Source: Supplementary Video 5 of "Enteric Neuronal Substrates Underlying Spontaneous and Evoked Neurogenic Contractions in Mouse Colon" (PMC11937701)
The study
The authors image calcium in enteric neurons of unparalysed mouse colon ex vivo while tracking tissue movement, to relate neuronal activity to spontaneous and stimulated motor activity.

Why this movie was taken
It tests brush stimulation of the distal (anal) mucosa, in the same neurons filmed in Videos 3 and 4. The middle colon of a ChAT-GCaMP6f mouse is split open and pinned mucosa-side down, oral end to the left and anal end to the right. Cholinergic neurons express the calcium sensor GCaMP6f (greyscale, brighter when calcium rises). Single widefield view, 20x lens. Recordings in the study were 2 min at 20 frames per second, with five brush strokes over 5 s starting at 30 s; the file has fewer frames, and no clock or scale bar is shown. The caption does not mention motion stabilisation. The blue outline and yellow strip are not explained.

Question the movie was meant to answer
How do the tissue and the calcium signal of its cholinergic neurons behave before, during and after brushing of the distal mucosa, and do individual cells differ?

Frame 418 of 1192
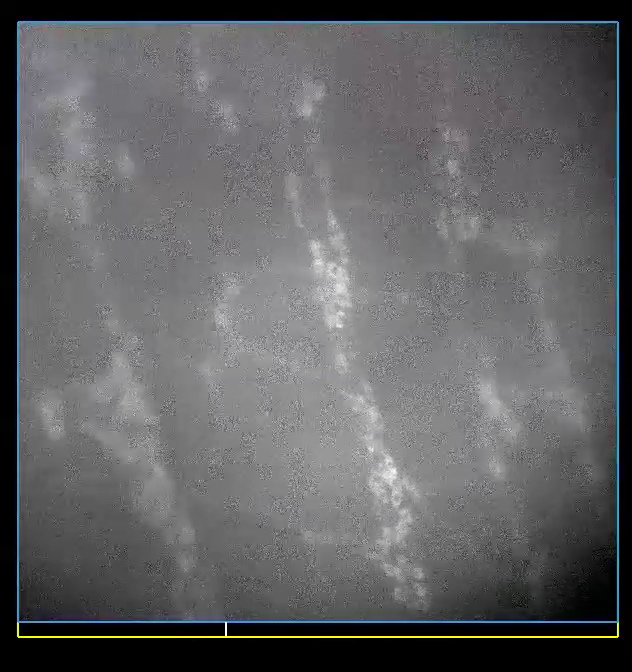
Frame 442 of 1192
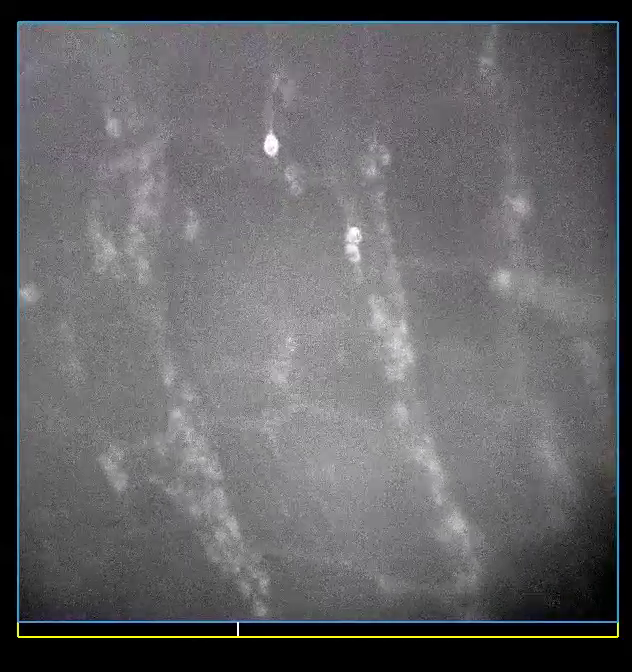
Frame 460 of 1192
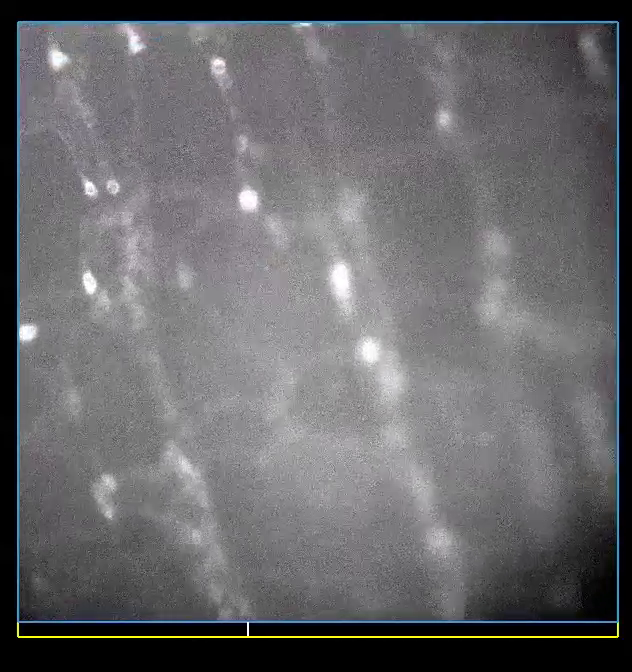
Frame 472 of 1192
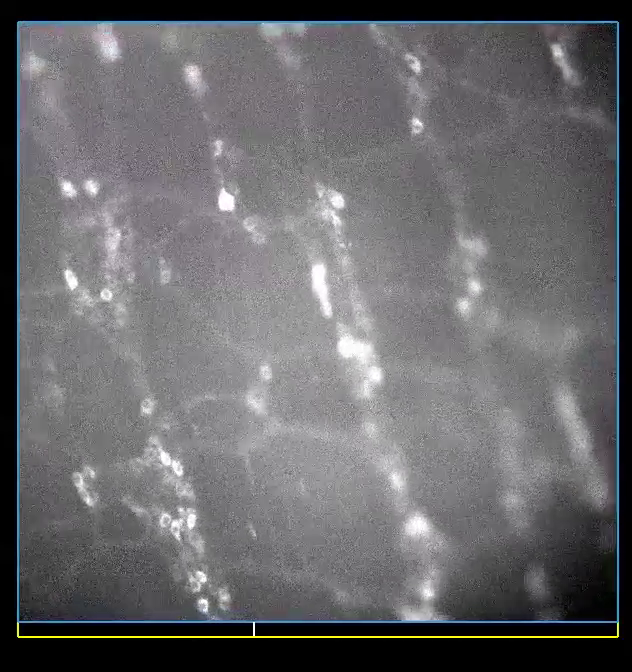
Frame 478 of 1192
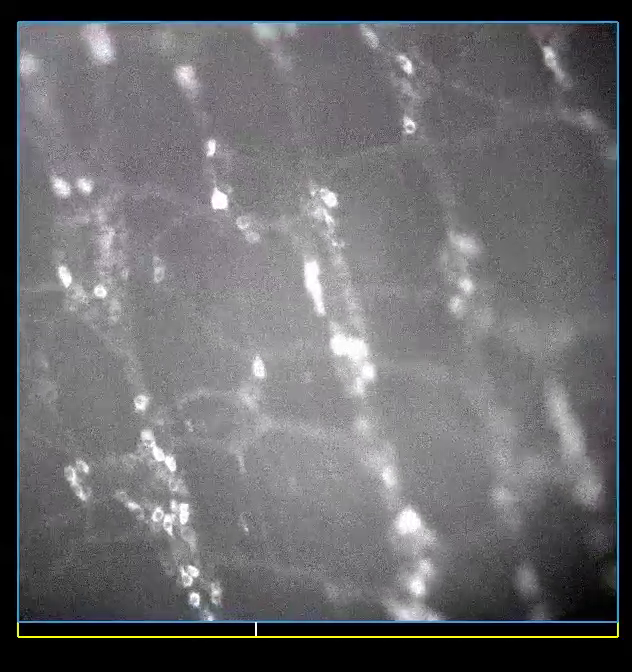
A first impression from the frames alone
Firing appears to spread along the circular axis, from the side-branch end to the far end of the ganglia. The frames show that the strongest early cells (the small-cluster neuron, the side-branch pair, the anal-side strand-junction neuron) all lie toward the same circumferential end. Other neurons enter from beyond that end already bright. The neuron further along the central ganglion joins by frame 460, and the far-end groups of the central and oral-side ganglia join around frames 465-478. The notes describe two stages but not this gradient. A distal brush is expected to recruit an ascending, oral-anal pathway, so circumferential progression of a few seconds would mean activity also travels around the gut, or that its source lies off to one side. It is too slow for simple axonal conduction, so repeated synapses, slow transmission or an advancing mechanical stimulus are possible (inference).

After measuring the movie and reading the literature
Two groups of gut neurons, no clear wave
After the far end of a mouse colon is brushed, about a quarter of the measured nerve cells light up first and most others follow within about four seconds; the early cells lie mostly toward one side of the view, which looks like a spreading wave, but the cell-by-cell timings do not clearly show one.

The first reader saw firing begin at the side-branch end of the ganglia and reach the far end seconds later. I tracked 45 cells through the contraction. The opening is real: the small-cluster neuron and a side-branch cell brighten at frames 427-429, and 9-12 of 43 usable cells are early. Of 37 well-tracked cells, 24 start at 461-475. Early cells make up 5 of 12 at the upper end and 2 of 19 at the far end.

A wave should also order cells within each stage and along each ganglion. Across all cells, half-rise onset correlates with circumferential position at 0.25-0.29, and within the late group at essentially zero. A side-cluster cell well down the oral ganglion is bright by 449, while cells nearer the supposed source reach half-rise after those at the extreme far end. Several neurons at the supposed source end are among the last.

Not everything agrees. Lower-threshold onsets give significant correlations, up to 0.60. The oral far group blurs at 455-461, just as it lights, so a late gradient shorter than about two seconds could be hidden, and the far central ganglion is blurred throughout. In the proximal-brush movie of the same field the gradient is significant (0.46), even among late cells. It is not significant in the spontaneous movie (0.27) and absent overall in a second field with distal stimulation (0.04). The tissue also slides about 100 pixels downward, bringing in already bright cells from the upper side only.

The source paper describes an early cholinergic subtype recruited near movement onset and a middle one about 4 s later. The delay here matches if the file spans 120 s (inference). That these are the same subtypes is inferred too. Only 2 of 8 early cells checked, the two leaders, are among the earliest in all three movies of this field. Order agrees between the brush trials only after poorly tracked cells are dropped (0.51 against 0.26), and not with the spontaneous trial. So the paper's fixed subtypes fit these data but are not demonstrated by them.

The nearest report of spread found slow, patchy, anal-to-oral recruitment after anal stimulation, with delays inside single ganglia.

I conclude that staged recruitment with unevenly placed early cells is the likelier account. Travel around the gut is not supported, but one of three other movies keeps it open. Repeated trials in more fields, stabilised in focus, with the brush moved around the circumference, are the missing test.

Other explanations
A. True circumferential spread over seconds, about 18%. For: early cells cluster toward one end; 20% and 35% threshold correlations; mmc4 rho 0.46, also in late cells; blur could hide a late gradient. Against: no gradient within the early or late group of mmc5, no significant one within any strand, reversals in the oral ganglion, none overall in mmc10.
B. Focus and field entry shaping the gradient: a contributor (about 50% that it matters), not a full cause. Tissue moves about 100 px down, so cells beyond the upper edge enter already bright (L1, A8), with no equal sampling below. Far central sharpness falls from 0.55 at frame 401 to 0.10 at 479. Against as full cause: the far oral group is sharp yet mostly dim at 443-449, and sharp and bright at 467-473, so its late start is real.
C. A mechanical stimulus advancing around the gut, about 7%. Movement was measured; local strain was not.
D. Oral-anal spread, about 3%: rho 0.06-0.26, not significant; a fast wave would not be resolved.
The remainder, about 7%, is unresolved.

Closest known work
PMC11937701 (source, opened by passages): same preparation and event, with staged recruitment by subtype. Differs: no circumferential analysis found.
PMC4639702 (opened by passages), the nearest on spread: GCaMP3 mouse colon, anal stimulation; slow anal-to-oral activation of myenteric cells over about 10 s, apparent speed printed as "~130 μms^−1", patchy and "somewhat haphazard", with delays between and within single ganglia. Same: staggered recruitment over seconds after anal stimulation, even within a ganglion. Differs: anal-to-oral direction, 10x, neurons and glia together; no circumferential direction in the passages read.
PMC7418536 and PMC12487589: abstracts only, coordinated firing in colonic motor complexes.
Left as new: only an uneven placement of early cells in one field, and an unreplicated gradient in mmc4.

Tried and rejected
First registration failed on a library argument and the first mmc10 script crashed; both redone. Hand-placed cells were tracked by chained local correlation: good by eye in mmc5, but some edge cells in mmc3 and mmc4 were corrupted, so seven were dropped by inspection and tests rerun. That selection raised the mmc4-mmc5 order correlation from 0.26 to 0.51. The 20% onsets gave the strongest gradient but are most exposed to blur and drift. The mmc10 list includes weak and pre-response points and several peaks per cell. Of its 22 strongest points (peak 47 or more) 17 start at 367-382, spread over y 109-428; the four lowest of these start at 379-382, about 0.3-0.6 s after many mid-level ones, so a sub-second lag is not excluded, although low cells are visibly brightening by 367-370. Cells are hand-picked and not independent, so p values are descriptive. No movie is a true negative control, since each contains the same kind of contraction.

